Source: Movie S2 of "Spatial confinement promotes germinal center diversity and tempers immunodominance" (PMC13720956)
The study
Germinal centres (GCs) are clusters of motile B cells in lymph nodes. The authors delete Gα13, part of a signalling pathway implicated in GC B cell positioning, and compare mutant with control mice by live imaging and B cell receptor sequencing.

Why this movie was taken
It is one of three control movies. An explanted popliteal lymph node from a Gna13 fl/+ Cre-ERT2 S1pr2 Rosa26 Ai14/+ mouse, immunised with NP-KLH in alum, given tamoxifen on days 15 and 17 and imaged by two-photon microscopy on day 19. Orange: Ai14 (tdTomato), switched on in GC B cells; the paper identifies GCs as tight clusters of orange cells. Green: second harmonic signal. Gray spheres mark cells tracked outside or near GC borders, with trailing gray lines for the past 350 s; static or low-displacement cells were filtered out of the tracking. Single view of a 65 µm stack, one stack about every 38 s for 45 min. Clock in min:sec at bottom right; scale bar 50 µm.

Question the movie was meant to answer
How do labelled cells outside or near the GC borders move over time, and where do they go relative to the GCs?

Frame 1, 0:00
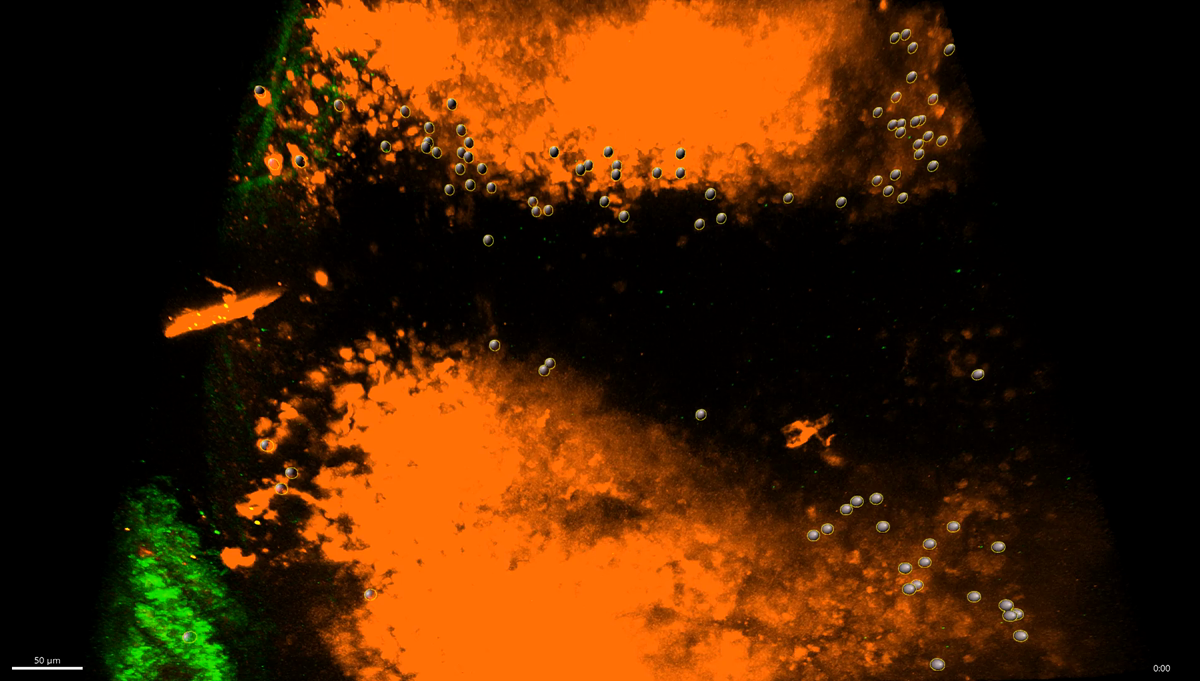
Two germinal centres (GCs) lie side by side in this lymph node, each a dense mass of tdTomato-positive B cells, with a largely unlabelled zone between them that is probably mantle or neighbouring follicle packed with unlabelled lymphocytes. Collagen, giving the second harmonic signal, marks what is probably the capsule along one flank.

GC B cells crawl constantly as they divide, mutate their receptors and compete for antigen and T cell help. From other work, they stay clustered because S1P is low in the follicle centre and higher outside; S1PR2, signalling through Gα13 and Rho, restrains migration toward the periphery. These control cells should keep one working Gna13 allele, so the movie tests how labelled cells behave at the border when confinement is probably available. One allele may not fully equal two: mice heterozygous for Gna13 in B cells also develop tumours, less often than knockouts (PMC11362015). Because the tag is permanent, cells outside could be GC B cells or their memory or plasma-cell descendants.

At the start, the two clusters are distinct but their edges are ragged: single cells fringe both, crowd toward the collagen and thin out into the gap, where few are tracked. Large elongated and branched labelled cells are probably not B cells, perhaps stromal cells or macrophages. With no track history yet, the frame cannot distinguish leaving, returning or patrolling.

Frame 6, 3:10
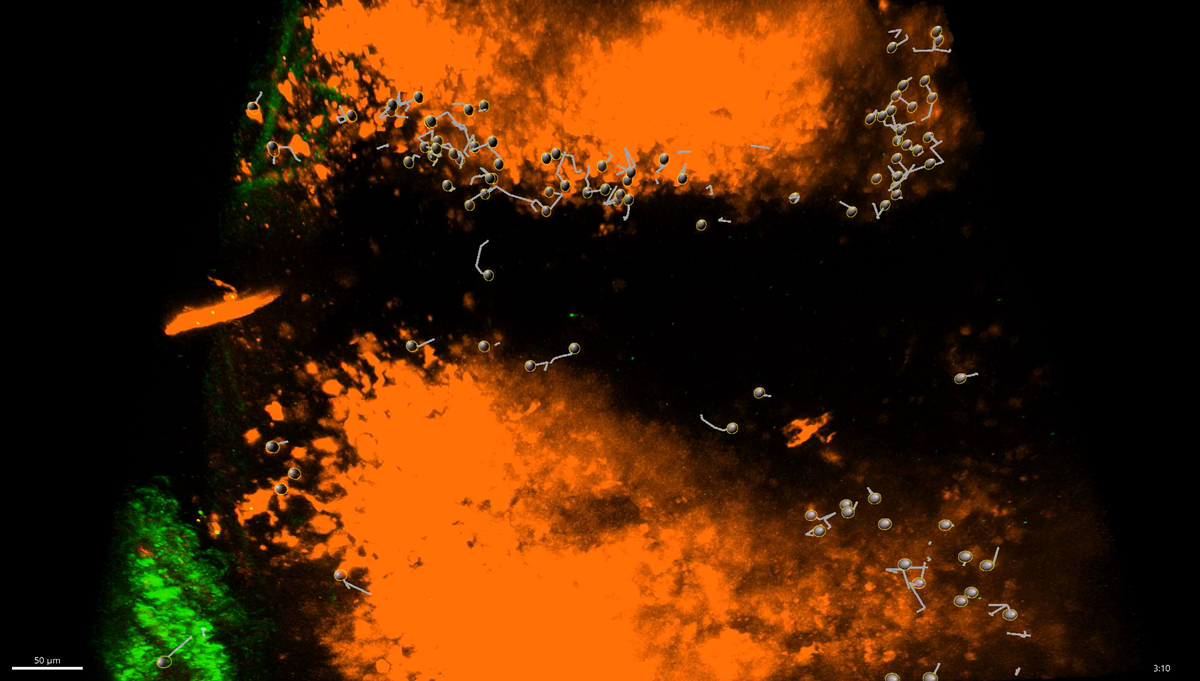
The labelled border cells are crawling actively, but most stay on the fringe of their own GC. Along the edge facing the gap, their paths bend, double back and overlap, and some run along the rim, as expected of motile B cells turning often while something restrains outward spread. S1PR2-Gα13 signalling from the remaining Gna13 allele could provide that restraint, though three minutes cannot show it.

A few cells travel farther. The lone cell in the gap moves about 25 µm toward the opposite GC, mostly in the first two minutes, then slows and turns, still well short of it. Its pace, near 8 µm/min, fits B cell crawling reported elsewhere, which two-photon tracking describes as a random walk that holds direction for only a minute or two (PMC5165234). At the second GC, one cell moves outward and another skirts the edge, so there is no common drift.

The elongated and branched cells hold their places, supporting a stromal or macrophage identity. Both GC masses persist essentially unchanged.

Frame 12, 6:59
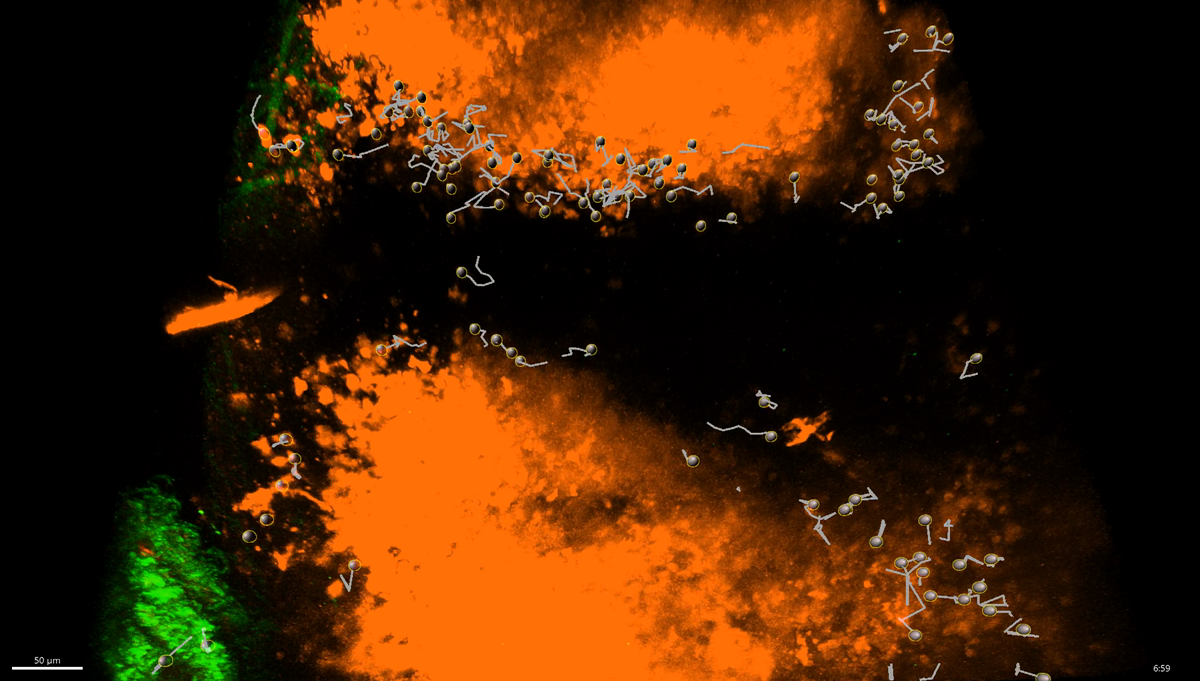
The border cells alternate runs with pauses and turns, and none crosses from one GC to the other. The lone cell in the gap gives up its advance: it turns sharply and moves sideways, ending about 20 µm from its earlier position and still between the two GCs. That looks more like wandering than steady attraction to the second GC. At the first GC, one cell darts about 15 µm outward within a frame or so, then stays at the edge for about three minutes. Such stalling fits restraint through S1PR2-Gα13, but ordinary pausing would look the same.

Movement is not purely local. A cell outside the second GC keeps its direction for nearly 30 µm along the gap, slowing near the branched labelled cell. Contact might be slowing it, although the two could lie at different depths. Another cell runs along the first GC's margin toward the collagen. Near these travellers, other cells merely loop in place, so the labelled population probably mixes exploring and lingering cells.

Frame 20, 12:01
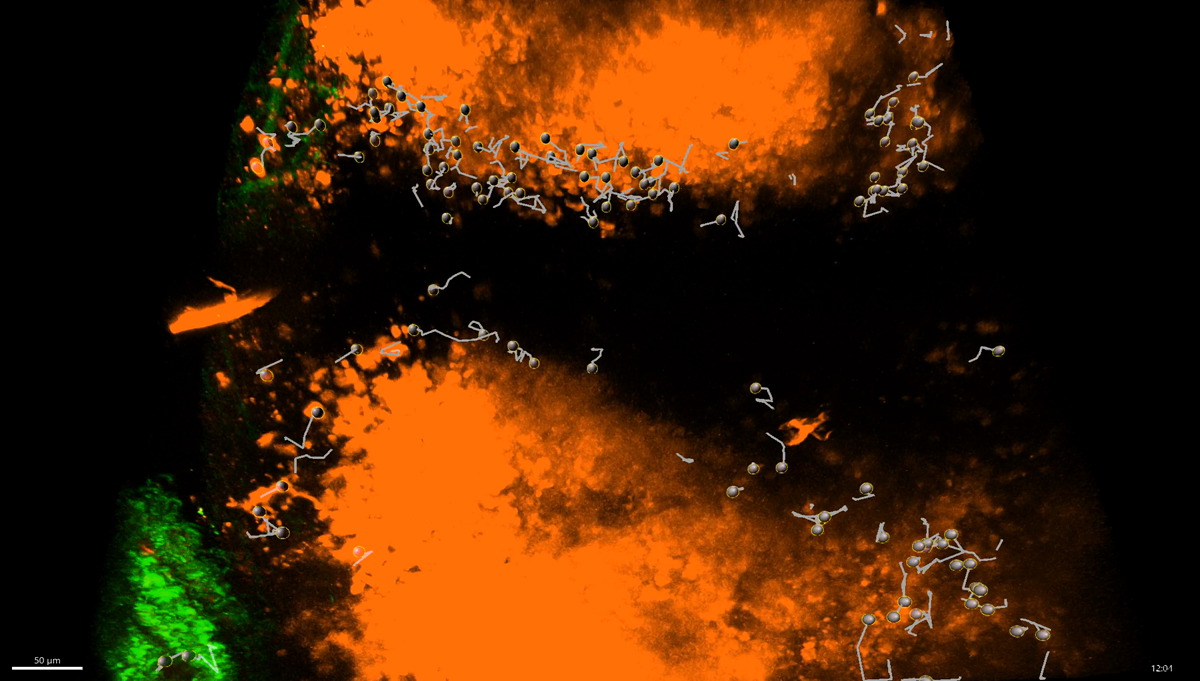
The labelled border cells keep exploring along the GCs rather than leaving them, and their paths turn inward as well as outward. On the second GC's rim, one cell runs about 40 µm toward the collagen-bounded side, fastest at roughly 16 µm/min, then slows near 10:09. The lone gap cell goes the same way for about 20 µm, then stalls, still between the clusters. Following the rim could reflect balanced guidance cues or stromal tracks; neither is visible here.

The cell near the branched labelled cell never quite stops: it creeps at only about 5 µm/min and curves round steadily, ending some 20 µm away on the second GC's side, so any contact was temporary. On the collagen side, one cell closes on that GC by 25–30 µm while another moves outward and stops. At the first GC, an outlying cell barely shifts. This two-way traffic fits S1PR2-Gα13 confinement as a bias on a motile population, but a few such turns could be random. No tracked cell visibly crosses between GCs.

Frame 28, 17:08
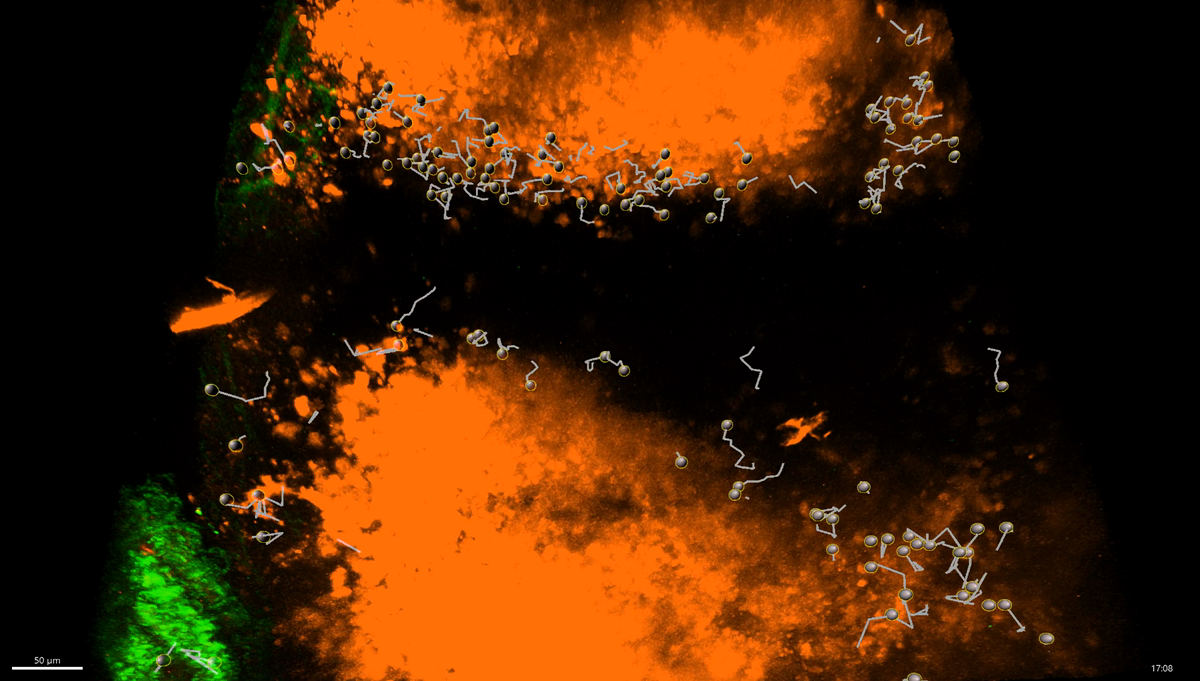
Border cells continue to exchange places between the gap and the GC fringes, and the clearest change is an arrival. The lone gap cell ends its stall and moves about 35 µm in short bursts to the second GC's fringe, where it pauses by about 16:30. Its earlier sideways turn was therefore a detour, though one arrival cannot separate attraction from a random walk. It was already in the gap at the start, so it does not prove exchange between GCs.

Near the branched labelled cell, two cells move outward by 25–35 µm, and tracking of one ends in the gap. Their neighbour runs a similar distance back along the GC rim, while a far-flank cell moves inward. Such traffic suggests that any S1PR2-Gα13 restraint biases movement without forming a barrier. On the collagen side, one track leaps about 25 µm in one step, fast enough for a B cell to suspect a linking error. Both clusters stay intact.

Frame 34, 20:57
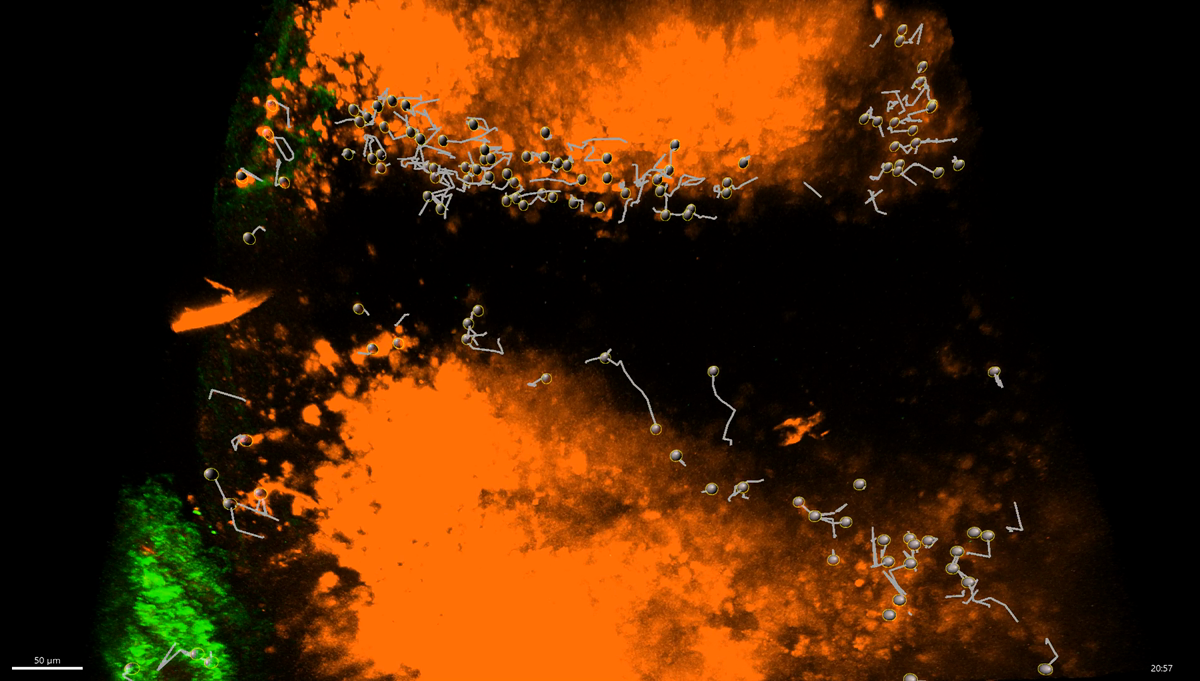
The border cells now show their longest sustained runs so far. One cell that had been lingering on the second GC's rim crawls about 45 µm along the margin in under four minutes, near 12 µm/min, without leaving the fringe. Nearby, the outward-moving cell beside the branched labelled cell does not turn back. It advances, pauses briefly, then advances again, adding about 40 µm in all and ending in the gap, still roughly 100 µm from the first GC. In other two-photon work GC B cells hold direction for only 1–2 min (PMC5165234), so both runs are persistent ones. Leaving the fringe is thus possible in these controls, as expected if S1PR2-Gα13 lowers the odds of straying without blocking it. A memory or plasma-cell descendant might also respond less to that restraint, but the tag cannot tell.

Elsewhere traffic stays mixed: a small group on the second GC's rim edges about 20 µm outward, cells on its collagen side also shift outward, and some on the opposite flank move inward. Last interval's arrival remains at the fringe. First-GC border cells keep looping. New tracks appear in the gap, perhaps cells rising from other depths, so their origins are unknown.

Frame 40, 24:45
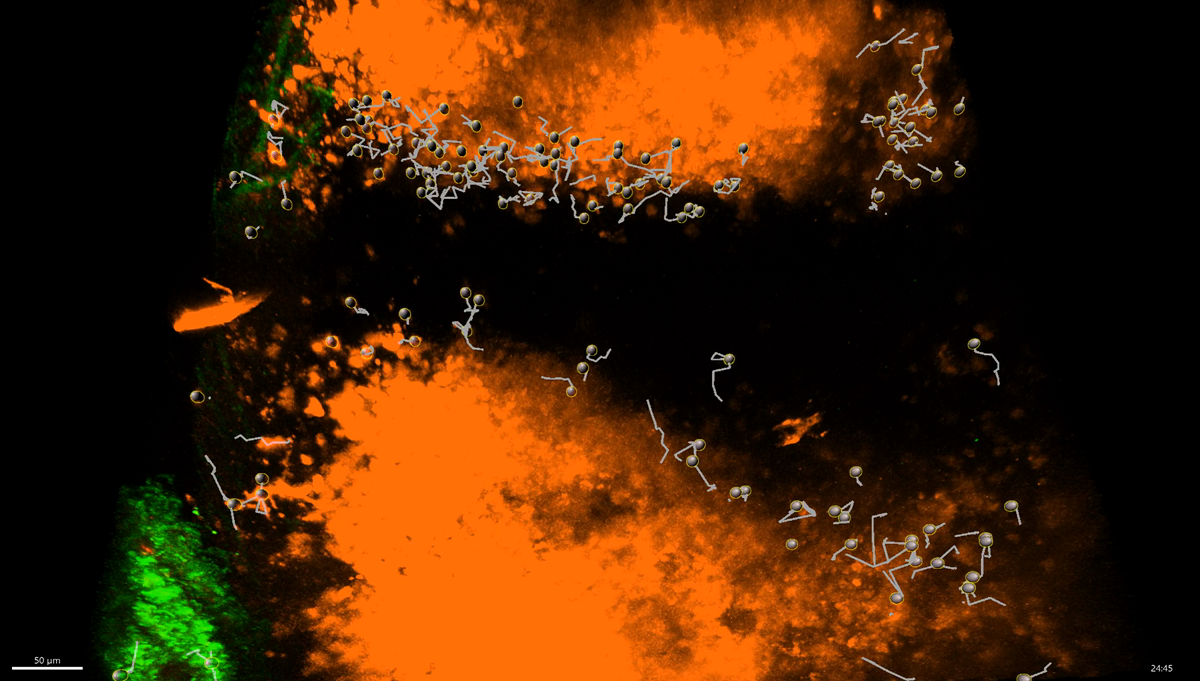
Cells that left the GC fringe lose momentum rather than cross. The cell that had advanced into the gap gains only about 10 µm more, then turns sideways, leaving it roughly 100 µm from the first GC. The long-distance runner on the second GC's rim also slows, and its track ends within about 25 µm, still on the margin. Bursts followed by stalls again look like B cell run-and-turn crawling, with no visible pull toward the other GC.

Excursions still begin elsewhere. At the second GC's tip, two of the small group end side by side in the gap after edging 10–20 µm farther out, perhaps along shared stroma or through ordinary crowding. A far-flank cell also moves about 25 µm into the gap. On the collagen side, one cell crawls steadily inward by about 30 µm, near 10 µm/min, with its labelled body visible beneath the track; a second inward track makes its move in a single step and may be a linking error. First-GC border cells keep looping. This exchange remains compatible with S1PR2-Gα13 biasing turns, but the movie cannot separate that from chance.

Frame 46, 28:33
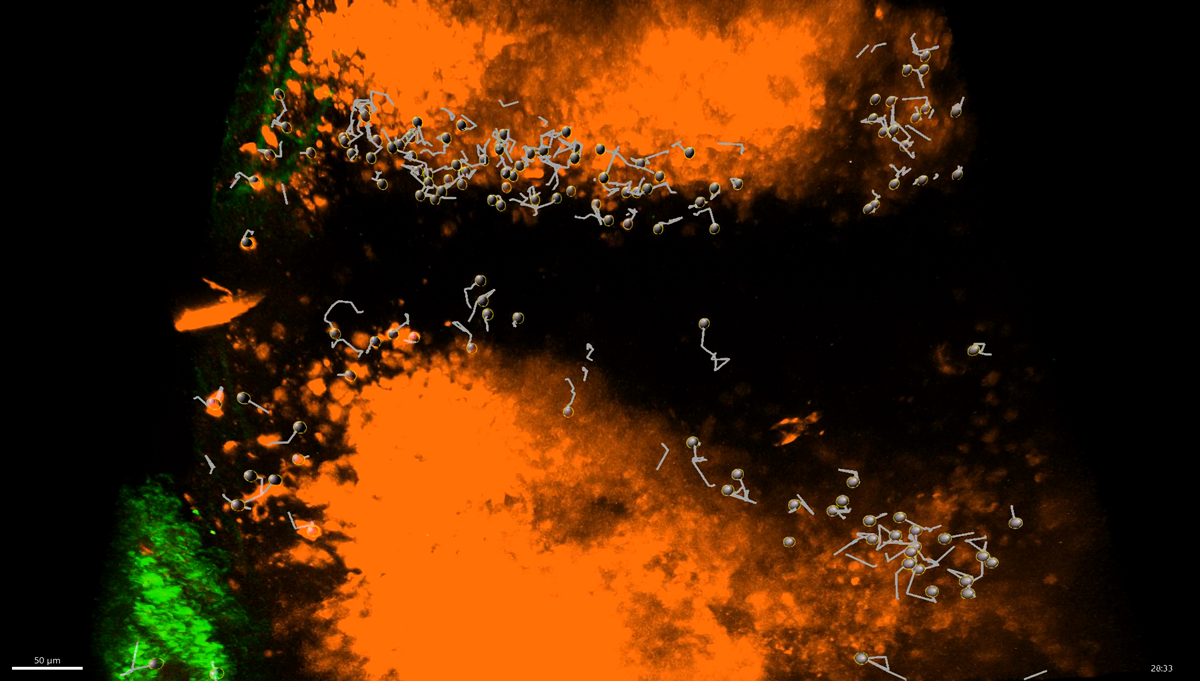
Stalling in the gap turns out to be reversible. The cell that had left the second GC and turned sideways first loops in place for over two minutes, then makes a net advance of about 30 µm toward the first GC, more than half of it in the last step. It is still some 70 µm short of the other fringe. B cells crawl in such bursts elsewhere, so last interval's loss of momentum was a pause, not a halt at a boundary.

Another cell shows the opposite outcome. Near the second GC's tip, it sweeps sideways through the gap, then curves back to the fringe within four minutes, the kind of turn S1PR2-Gα13 signalling would favour, although random turning also produces arcs. The nearby pair barely advances, and the far-flank cell stalls.

On the collagen side, cells move both inward and outward, and first-GC border cells keep looping. Individuals stray while both clusters persist, and no crossing is visible.

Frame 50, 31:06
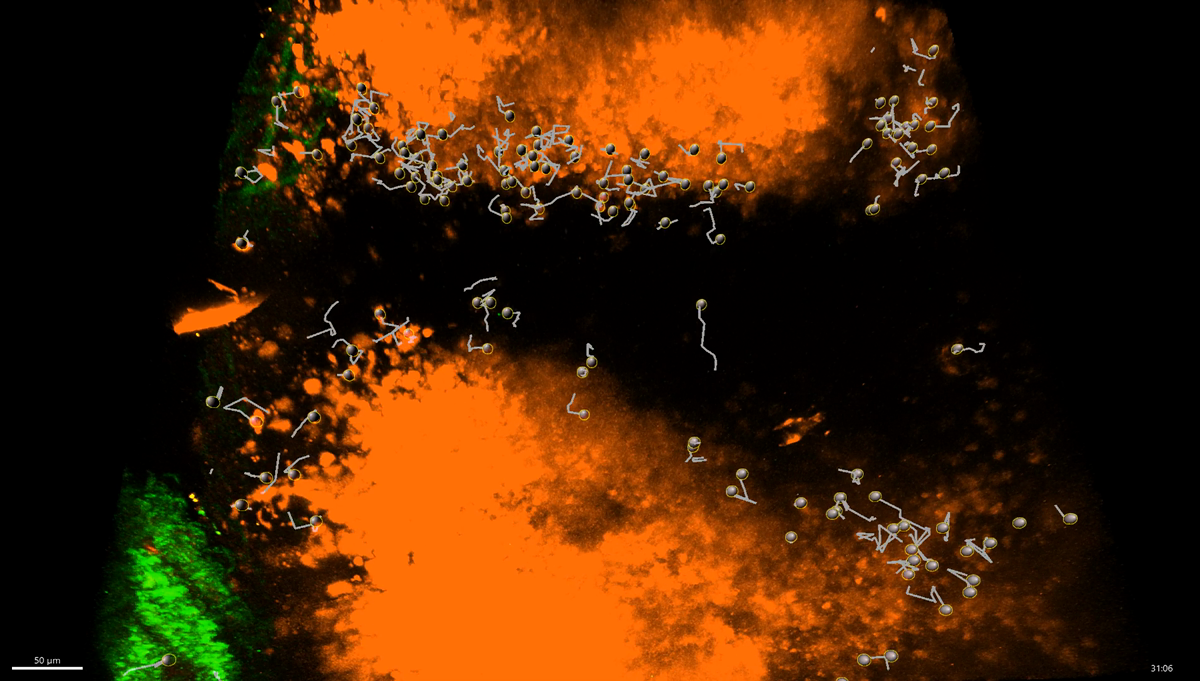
The cell crossing from the second GC makes more progress, then stalls again in the gap. It creeps about 13 µm toward the first GC over two minutes, half its previous pace, and holds still in the last step. A border cell from the first GC has meanwhile moved roughly 8 µm outward, leaving the two about 50 µm apart. This could become a crossing, but opposed wandering in one gap argues against a single shared attractant.

On the collagen side, a brightly labelled cell crawls smoothly inward by about 30 µm, near 12 µm/min. The visible cell body supports the movement, although its track may have been swapped with a neighbour's.

The cell that had arced back to the second GC's fringe steps about 15 µm toward the collagen before its track ends, so return did not mean re-entry. The pair near the tip still lingers, and most other border cells loop locally, consistent with biased or random turning.

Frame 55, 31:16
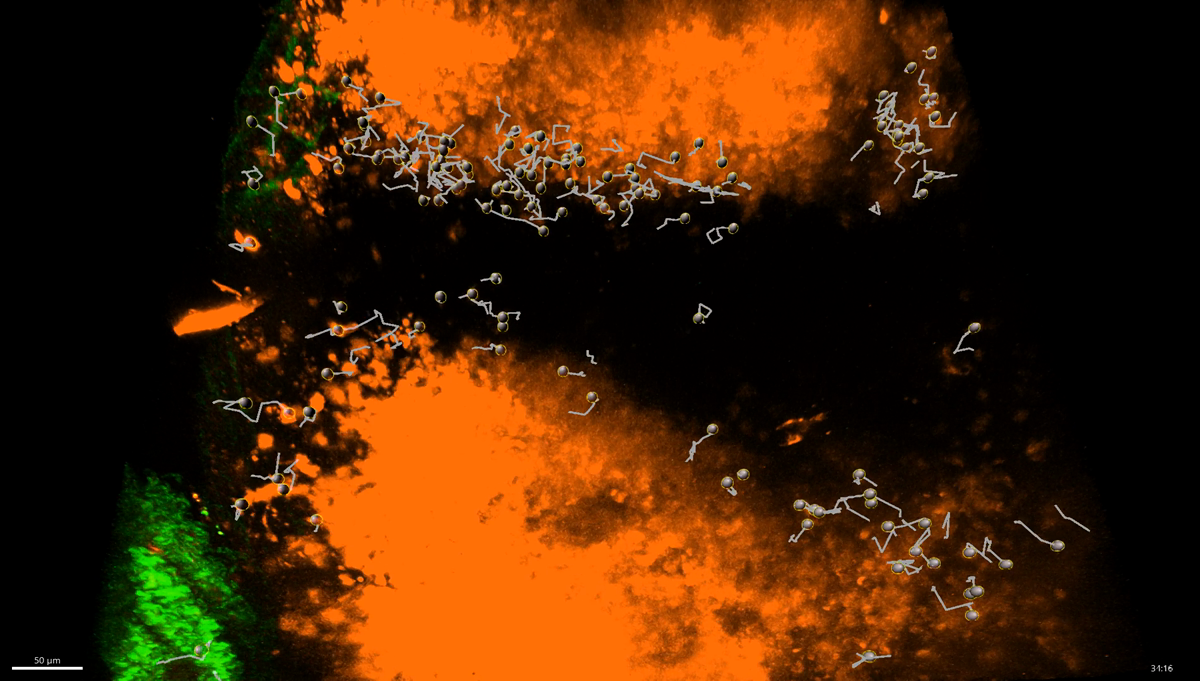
The attempted crossing falters. The cell that came from the second GC makes a small loop in the gap over about three minutes and ends roughly 10 µm back toward its starting side. The first-GC cell facing it also circles, returning about 8 µm toward its own cluster, so the two are now nearly 70 µm apart. Both reversals point the way S1PR2-Gα13 restraint would favour, but looping is also how an unguided, frequently turning B cell behaves. Neither seems drawn to the other GC.

Excursions continue at both clusters. A first-GC border cell runs about 25 µm along and out from its fringe in two minutes, near 13 µm/min, then stalls there, so that rim also releases cells briefly. On the second GC's ragged edge, a brightly labelled body crawls nearly 30 µm toward the collagen. On its far flank, one cell runs 30–35 µm away from the cluster and another advances 20 µm into the gap, while a mid-rim cell creeps about 20 µm outward. On the collagen side, a paused cell jumps nearly 20 µm inward in one step. Other first-GC tracks overlap too densely to tell looping from short runs along the rim. Straying remains individual while both clusters persist.

